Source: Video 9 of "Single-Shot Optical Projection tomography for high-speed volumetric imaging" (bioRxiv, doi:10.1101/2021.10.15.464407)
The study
The authors build an optical projection tomography system that records 8 projection views at once on 4 cameras, without rotating the sample, and test it on moving samples. Volumes are computed from the 8 views with an iterative algorithm (TwIST).

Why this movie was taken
To try the system on a live, unrestrained animal. A 4 d.p.f. wild-type zebrafish embryo, not anaesthetised, is in a wide tube (5 mm inner diameter in the text, 1 cm in the figure legends) and is not confined to the field of view. Contrast is absorption of transmitted white light, largely from natural pigmentation, with no fluorescent marker; intensity is inverted, so brighter means more absorption. Single panel, 3D render. Colour shows time: current volume pink, two previous and two subsequent volumes coloured as in the bar (green-blue to red). Projection views every 16 ms (62.5 volumes/s), 5 ms integration; no clock printed. Scale bar 100 µm in the video caption, but 1000 µm in figure legends for this dataset, so unsure.

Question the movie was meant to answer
How do the embryo's position and shape in the imaged volume compare between successive time points?

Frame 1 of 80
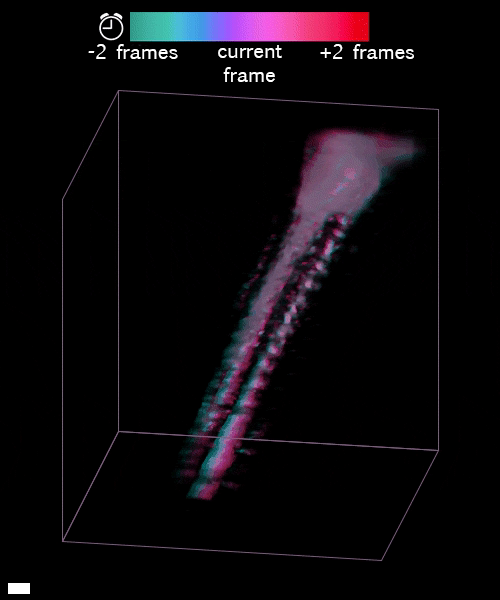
The system is a free, unanaesthetised 4-day-old zebrafish, whose segmented trunk muscles bend the body around the notochord. At this age, fish are known to swim in short bouts, as hindbrain and spinal circuits drive alternating left-right contractions that travel tailward at tens of beats per second. Volumes every 16 ms can therefore follow posture and drift, but may undersample the fastest beats.

Absorption picks out yolk and pigment, while the trunk muscle between them is nearly transparent. The thick, dense body is probably the yolk region, cut off by the edge of the volume so that most of the head is out of view. The smooth strand running back from it is probably the yolk extension with ventral pigment, and the beaded rows beside it are probably melanophores, the strongest being the dorsal larval stripe. The visible body spans about 18 scale bars, or 1.8 mm in projection if the bar is 100 µm, roughly half of a larva a few millimetres long.

The fish is nearly straight, with no strong bend such as an escape C-start, but it is not still. Earlier and later positions separate most at the tail, which is shifting to one side, while the anterior body shows a weaker, opposite shift and the mid-trunk overlaps well. That suggests the body is pivoting, by gentle swimming or passive turning.

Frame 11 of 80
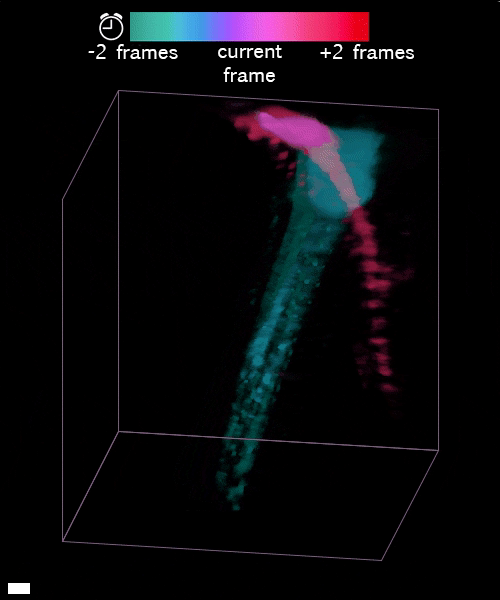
The fish has switched from slow repositioning to a sudden, powerful body bend, as trunk muscle on one side probably contracts almost together along much of its length. At first the body stayed nearly straight while the tail swung steadily sideways, with no bending wave, which favours passive turning or gentle postural adjustment. The anterior body then jerked sideways and the rear trunk faded just before the abrupt change.

The two earliest positions still show a straight fish. In the next volume almost no fish can be resolved at all, as expected if the body sweeps too far during the 5 ms exposure or briefly leaves the volume. The two following positions show a body arched near the top of the volume, with the pigment row well to the other side. So the reorientation takes about two volume intervals, roughly 32 ms, and its fastest part is the volume that is lost.

That speed excludes drift. In larvae, Mauthner-driven C-starts bend the body within about 10 ms, but a spontaneous fast turn is equally possible; no stimulus is shown, and the peak bend was not captured.

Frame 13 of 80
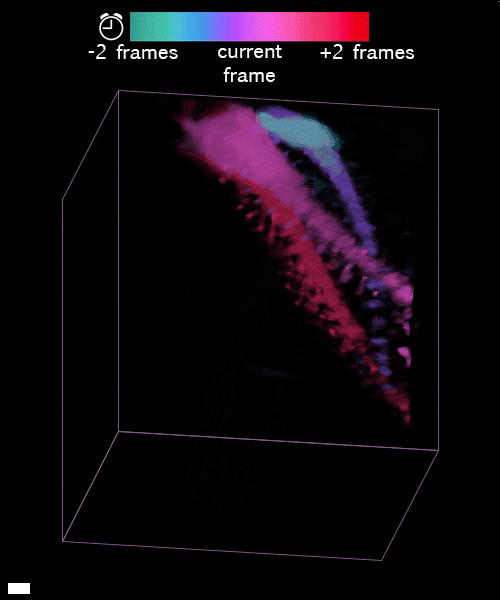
The fish is unbending from its fast turn onto a new heading, and the trunk is already swinging back. The compact patch, then thin arch, of the last two volumes gives way to a broad anterior body with a nearly straight trunk running obliquely, tilted roughly 50–70° in projection from its original axis. The reorientation is therefore largely complete about 50 ms after the last straight posture, if volumes are consecutive.

The trunk's return toward its former side, with the anterior body moving much less, suggests that muscle on the opposite side is now contracting. In larval zebrafish, an initial turning bend is typically followed by such a counter-bend, which pushes water aside and propels the fish; commissural inhibition helps the two sides alternate. Elastic recoil and water drag may contribute.

The tail reaches the volume's edge and is cut off, so its final beat is unseen. The sequence fits a C-start or a routine fast turn equally well.

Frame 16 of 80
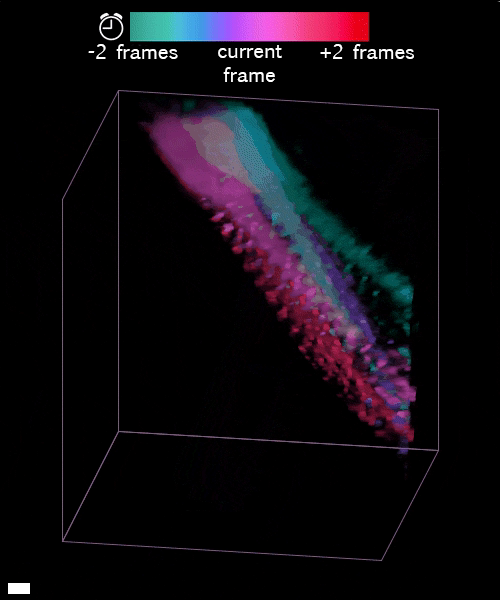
The fish has moved from the fast turn into smaller, reversing trunk movements, probably a short swim that carries it away. After the large counter-swing, the rear trunk moves slightly back in the next volume, then shifts again toward the counter-swing side. Such reversals are expected as left and right muscles alternate, although water drag or elastic recoil could add to them. They occur between single volumes, so any beat is near the sampling limit and its frequency cannot be read; larvae commonly beat at 20–60 Hz.

The whole body also moves: the thick anterior shifts by about half its width or more, and the trunk follows nearly parallel. In the upcoming positions the anterior almost stops while the pigmented rear keeps swinging, as if pivoting. The pigment spots spread into a broader band there, perhaps because the fish rolls.

The earlier turn angle was measured mid-bend and probably overstates the final heading change, since the trunk has swung partly back.

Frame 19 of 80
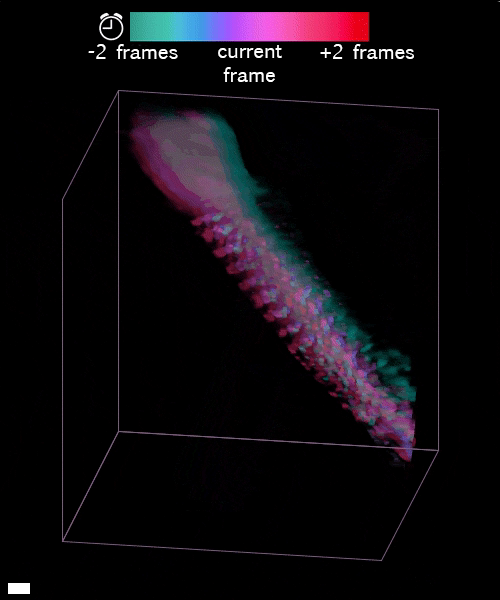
The fish has stopped beating strongly and is coasting to a near halt on its new heading, with its trunk muscles probably close to resting tone. The last large sideways step of the trunk comes at the start of this interval. After that, each volume overlaps the next more closely, and the anterior body creeps on in the same direction by only a small fraction of its width. The rear trunk settles slightly later than the front, and no further reversal is visible.

At this size, water drag is known to brake larvae soon after the tail stops driving them, so a decay within about 50 ms fits the end of a bout. The spinal rhythm has probably shut off, though weak beats of the unseen tail tip remain possible.

The melanophores now appear as separate spots in a persistently broad band. A lasting roll could explain this, but less motion blur could too, so my earlier suggestion of rolling is weaker.

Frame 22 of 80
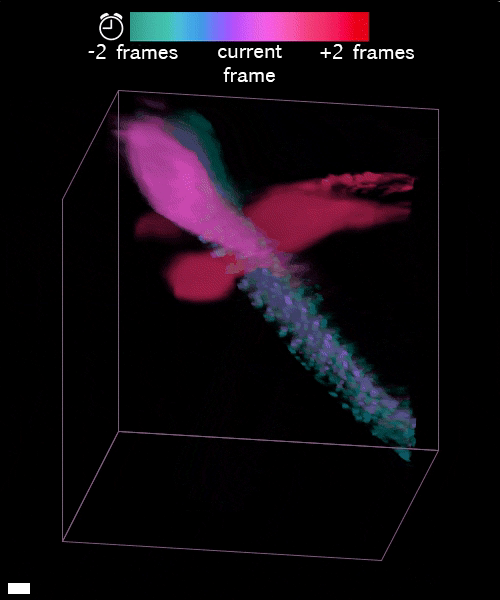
The fish breaks its near-halt with a second fast bend, as trunk muscle on one side probably contracts strongly again. Until then it only coasts: successive positions overlap closely, with a small sideways creep of the anterior body. The two earlier positions here keep the rear trunk and its melanophores on the old line. In the current one the anterior body has barely moved, but the trunk behind it is lost after a faint sideways smear, as expected if it whips away, blurs during the 5 ms exposure or leaves the volume.

In the upcoming positions a bulky body lies steeply across the old axis, with a pigment row at the volume's edge and rounded lobes at the opposite end. These could be parts of a tightly bent fish or two overlaid postures, so the turn's direction is uncertain.

The quiet spell was brief, so my suggestion that the bout had ended may be wrong; it could be a pause within one burst. A startle trigger remains unproven.

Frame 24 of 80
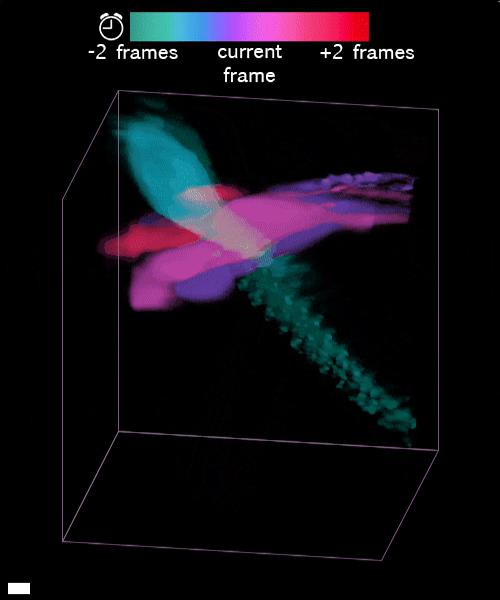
The fish has completed the fast part of its second turn and is now shifting more gradually. The trunk's old line survives only in the earlier positions, while the previous and current volumes both show the body lying across it, about 60–70° away in projection. Most of the change therefore falls within about one volume interval, roughly 16 ms if consecutive. Such speed suggests strong one-sided trunk contraction, but the peak bend may have been missed.

The rounded end and the pigmented trunk now appear in one posture, so overlay of two postures no longer explains them. If the paired lobes are the dark eyes and head, as their position suggests, the anterior has swung round while the trunk leaves the volume at the opposite side; a folded body remains possible.

From the previous volume to the current one, the rounded end moves outward by about its own width. In the upcoming position it shifts back across the body axis, which could be the start of a counter-bend, a roll or continued turning.

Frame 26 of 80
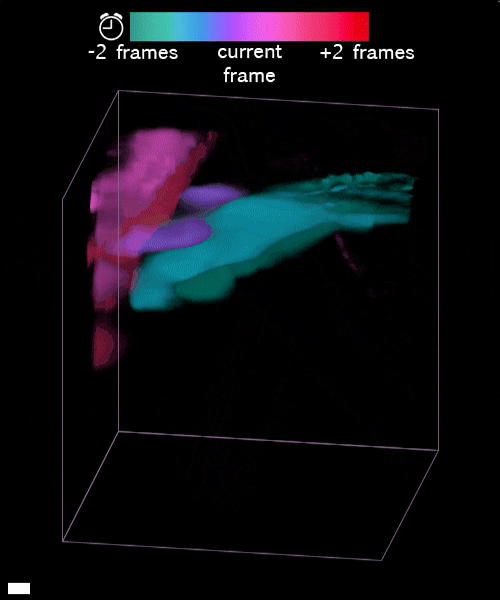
The fish is still turning fast: within about two to three volumes (roughly 30–50 ms if consecutive), it abandons the oblique posture and ends up at the side of the volume where the rounded end lay. So the gradual phase I described was only a brief interlude. First the trunk disappears, leaving two compact, strongly absorbing lobes. These could be the melanin-rich eyes, stretched by motion blur while fainter tissue is lost, but separated parts of a bent body are also possible. Next a broad, dense body appears much more steeply inclined, cut off by the volume's edge, and then it narrows to a slanting band.

This steepening continues the earlier rotation in projection, so it favours sustained turning over the counter-bend I suggested, although head and tail cannot be assigned securely. Strong trunk contraction, probably with thrust from an unseen tail, is likely driving it; drag alone would slow the fish. The narrowing may reflect a roll or the body leaving the volume.

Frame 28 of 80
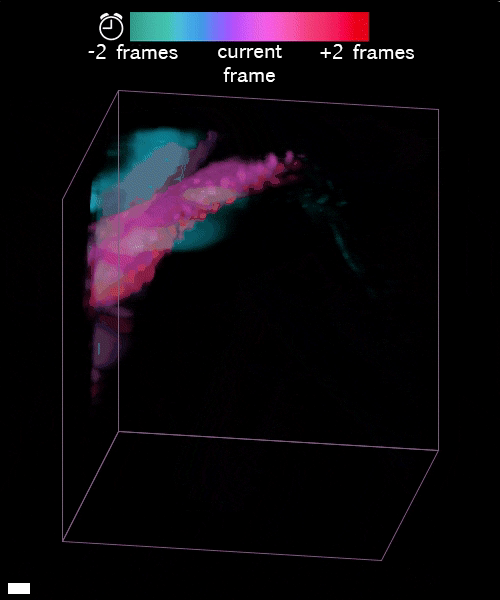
The fish is reversing its trunk swing: from the steep posture, the trunk swings back toward its earlier oblique line, as expected if muscle on the opposite side now contracts. The narrow, steep body is replaced in the next volume by a longer oblique trunk edged with distinct melanophores, roughly 20° less steep in projection. The following volume overlaps it closely, with only a small sideways shift. So the fast reversal takes about 16 ms if volumes are consecutive, then slows. The sharper pigment spots also fit slower movement.

A faint row of spots and a thin streak on the far side belong to the preceding volume, together with the broad body. They may be tail pigment, which would mean the fish was strongly bent, but they are too weak to be sure.

The steep posture was probably the far extreme of the turn, and the counter-bend undoes only part of it: the trunk still lies about 90° in projection from the line it held before this turn. In larval startles, too, a counter-bend only partly reverses the initial change of bearing (PMC3281131). Elastic recoil or roll could contribute, and clipping still hides the head.

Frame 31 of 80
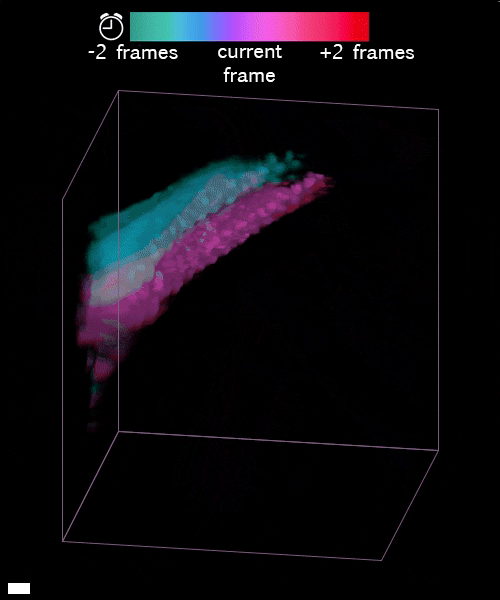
The fish follows its counter-swing with a sideways drift of the whole visible trunk, then almost stops. After the large swing, the trunk advances in the same direction for about three volumes, by roughly a third to half of its width each time. It stays nearly parallel to its oblique line rather than pivoting as before. The last positions almost coincide, so the fish brakes within about one or two volumes. My earlier report of slowing came too early.

No reversal is visible, so the motion was probably carried by momentum and perhaps weak tail thrust, until water drag or opposing muscle stopped it. This could be the end of a bout or only the turning point of a beat.

The faint streak on the far side does not recur, which fits a brief bend but does not prove it was tail. The trunk's slightly arched edge straightens, as expected if the muscles relax. Its melanophores now spread across its width instead of mainly along one edge, suggesting a slight roll, although reduced blur may contribute.

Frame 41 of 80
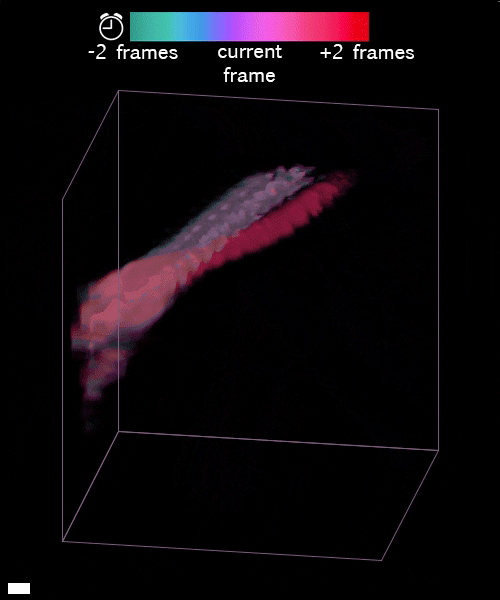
The fish ends its counter-swing with one small return stroke, rests for about 100 ms, then launches another bend. First the narrow rear trunk swings back by roughly half its width while the bulky end barely moves, as expected from a weak opposite contraction or elastic recoil. The halt I described earlier was therefore a turning point, not the end of the bout.

Next, successive positions coincide almost completely and the melanophores stay sharp, so visible movement has nearly ceased, probably because spinal motor output has fallen silent. Larvae are known to pause between bouts, usually for longer than this.

Only the upcoming positions show the new swing: the rear trunk jumps about its own width to the opposite side within one or two volumes, its spots smeared by speed, while the bulky end hardly shifts. Drift would move both together, so one-sided contraction is likely. This pivoting supports the bulky, clipped end being the heavier anterior. The trigger is unknown.

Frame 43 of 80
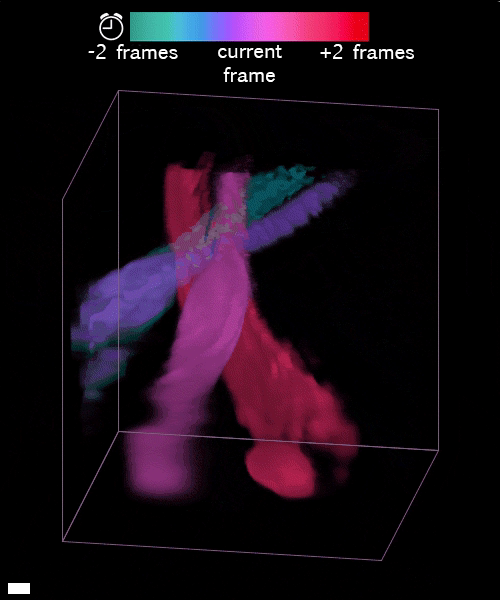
The fish turns the small tail swing into a full fast turn, with head and trunk now sweeping round together. From rest, the rear trunk moves first; in the next volume the whole body lies much more steeply, and in the upcoming one it tilts the other way. The bulky end travels in the same direction at both steps, about 80–90° in projection within two volumes (roughly 30 ms if consecutive), while the rear swings oppositely, so the body pivots about its mid-trunk.

The rear and then the bulky end moved toward the same side, as expected of a C-shaped bend driven by one-sided contraction. The current arch, however, is convex toward the turn, so opposing muscle may already be straightening the fish and the peak bend may have been missed. Melanophores are blurred away, which fits the speed. A rounded lobe then emerges at the bulky end, possibly an eye, further supporting that end as anterior. A roll and the trigger remain unresolved.

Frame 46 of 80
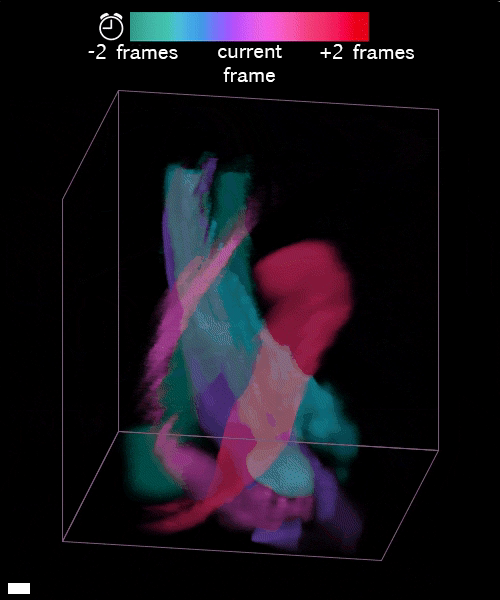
The fish surges forward briefly after its turn, then bends so hard that its body axis swings through roughly 130° in projection. First the bulky, probably anterior end advances along the body axis and is cut off by the volume's floor, while the trunk swings back by about half its width. That fits a counter-bend converting trunk contraction into thrust.

One volume later the straight trunk is gone. A thin, smeared rear trunk curves down almost continuously into a bulkier piece lying along the floor, so the fish is caught in a deep C-shaped bend, partly thinned by blur.

In the upcoming position a thick, rounded end lies high on the opposite side, and a narrow end tapers to the floor. These are probably head and tail, because the bulk that was travelling toward the floor now points up. The turn takes about 30 ms, implying near-synchronous one-sided contraction, although a folded trunk cannot be fully excluded. The turn I called full was thus only a first stage, and its trigger remains unknown.

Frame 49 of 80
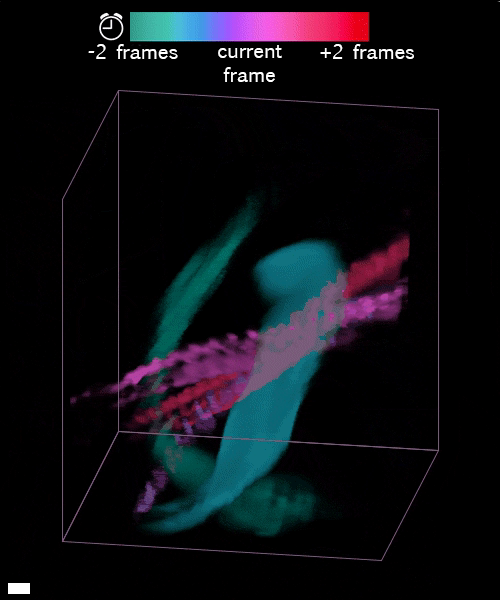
The fish is unbending from its extreme curl and driving off on a new heading, and its trunk is already beating back and forth. The thick, rounded body of the earlier volumes gives way within one volume (about 16 ms if consecutive) to an oblique, curved row of melanophores. In the current volume this becomes a broader, flatter trunk, cut off at the volume's edge on the leading side and tapering on the other, probably toward the tail. In the upcoming position the tapered end swings partly back while the leading side shifts the opposite way. This pivoting reversal suggests left and right muscles are alternating, though recoil could contribute.

No bulky anterior remains, so the head has probably left the volume, as expected from a propulsive stroke. The sharper spots fit slower trunk motion, and the broadening of their row may reflect a roll.

The extreme bend partly relaxes: if the head leads out at the clipped side, the heading settles roughly 105° from its pre-bend direction in projection, about 25° less than at the peak seen.

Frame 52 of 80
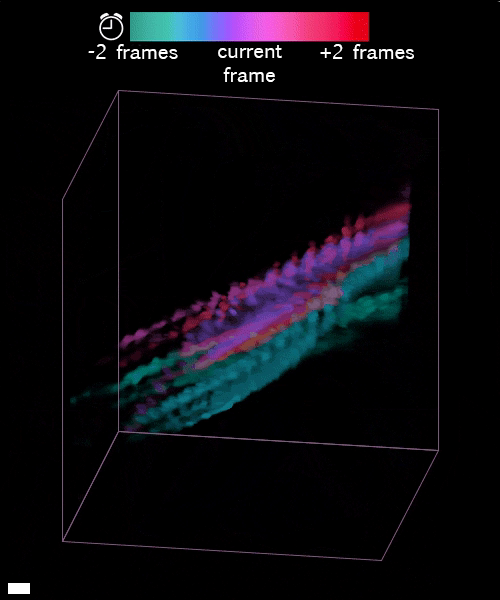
The fish finishes the turn with one more tail beat and a sideways shift, then brakes almost to a halt with its trunk nearly straight. The tapered, probably tail end, which had just swung back, reverses once more, while the opposite side keeps moving the way it was going. The whole visible trunk therefore moves across by roughly its own width in one volume (about 16 ms if consecutive), with little change in angle.

The next two positions largely coincide with it, apart from a small further shift toward the clipped side. So the swing decays within about one or two volumes, probably because the left-right motor rhythm is ending and water drag absorbs the remaining momentum. Opposing muscle contraction could also brake it, and this may again be only a turning point.

As it slows, the melanophores resolve into evenly spaced rows along the trunk edges, as expected with less blur. Their broad separation persists, so a lasting roll remains possible. The head is still out of view.

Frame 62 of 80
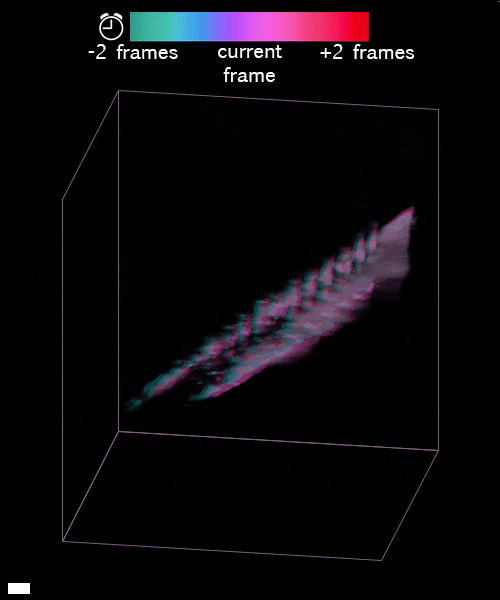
The fish makes one last small return stroke and then glides almost passively. The halt I described was therefore only a turning point, as I had suspected. After the volumes overlap briefly, the whole visible trunk swings back by roughly half its width within one or two volumes. It stays almost parallel to its old line: the tapered, probably tail end travels slightly farther than the clipped end, tilting the body by only about 2–4° in projection. Weak opposite-side contraction could produce this, as could elastic recoil or the momentum of the previous stroke.

No further reversal is visible. The sideways steps shrink to a creep over about five volumes (roughly 80 ms if consecutive), probably because spinal motor output has stopped and water drag is absorbing the remaining momentum. In the latest volumes, the melanophores also shift slightly along the body axis toward the clipped side, by only about 3 µm per volume (0.2 mm/s) if the bar is 100 µm. So slow a creep fits the end of a head-first coast and supports the unseen head lying there, though passive drift could add to it.

The near-still melanophores sharpen into two separate rows, probably larval stripes. Their separation persists without blur, so the fish probably shows a different side, having rolled, though the viewing angle could contribute.

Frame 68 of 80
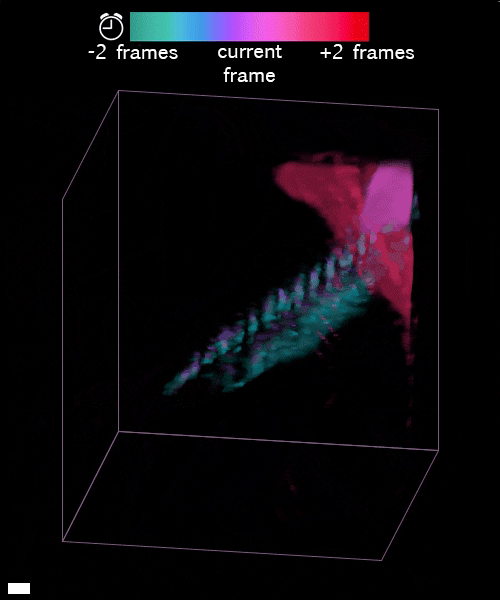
The fish glides passively for about another 80 ms, then breaks off with a new fast bend. During the glide its stripes stay parallel and sharp while the tapered end follows the clipped end along the body axis, with almost no sideways beat. This fits a head-first coast with spinal motor output nearly silent.

The bend then begins within about one volume (16 ms if consecutive). The two earlier positions still hold the straight trunk, although one melanophore stripe has already faded in the later of them, perhaps as the fish rolls or starts to move. In the current volume, only a dense block remains beside the clipped end. It is probably the anterior swinging back into view as muscle on one side contracts, while the trunk is blurred or outside the volume.

In the upcoming positions, a broad body spreads back over the old axis, with a narrower part running down the volume's edge. That suggests a strong turn, but a folded trunk is also possible, and no trigger is visible.

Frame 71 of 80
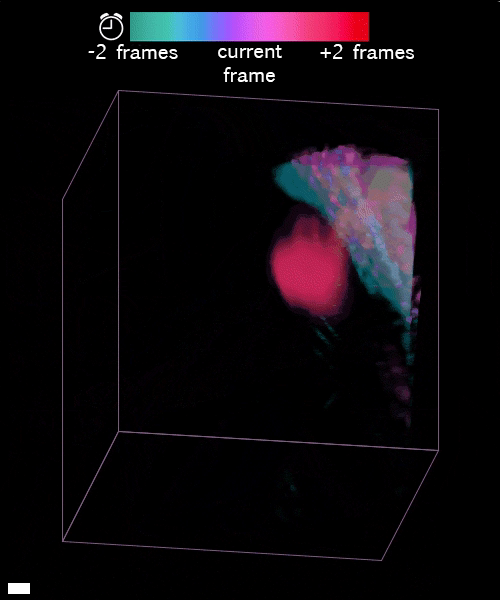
The fish completes a fast turn, nearly stops for a few volumes, then moves abruptly again. Within about two volumes (roughly 30 ms if consecutive), the straight trunk gives way to a broad body lying across its old line, about 90° away in projection, which suggests strong one-sided contraction. Smooth and blurred at first, this body then shifts slightly back toward the volume's edge and resolves into sharp melanophores. The next positions nearly coincide, so the fish brakes, probably through drag or opposing muscle, or is paused at the turning point of a beat.

Only the latest upcoming position adds a dense, rounded mass beside the trunk, absent one volume earlier. Its soft edges fit rapid motion. It may be the head or a tightly bent body seen end-on, implying another fast bend, but its identity is uncertain.

The speckled tissue in the corner also weakens my reading of the dense block as anterior; it could equally be trunk, with head and tail outside the volume.

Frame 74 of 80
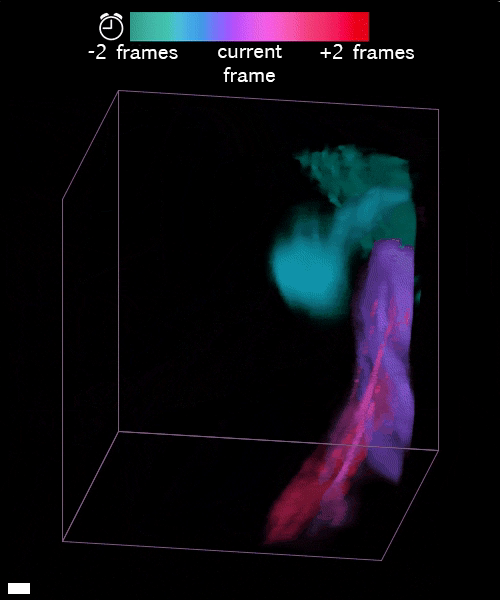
The fish is springing out of another extreme bend and swinging its trunk into the opposite stroke, the start of a new fast turn. The rounded mass lasts for one volume and a curved arm joins it to the tissue at the volume's edge, so it was probably strongly bent body seen partly end-on, making my idea of an isolated head less likely.

In the next volume (16 ms if consecutive), the curl is gone and a long, smooth trunk runs steeply down the edge. One volume later, its lower part swings sideways by roughly a body width, then advances a smaller distance toward the floor. This suggests a counter-bend, with opposite-side muscle contracting and recoil perhaps helping.

Melanophores, blurred away in the first extended posture, partly reappear as the shift slows. A thin, dense line along the trunk could be a pigment stripe seen edge-on, which would fit a roll. A second view of the same recording (Supplemental Video 6) shows the bulky yolk region toward the floor and the trunk tapering above it, so the head probably leads downward out of the volume.

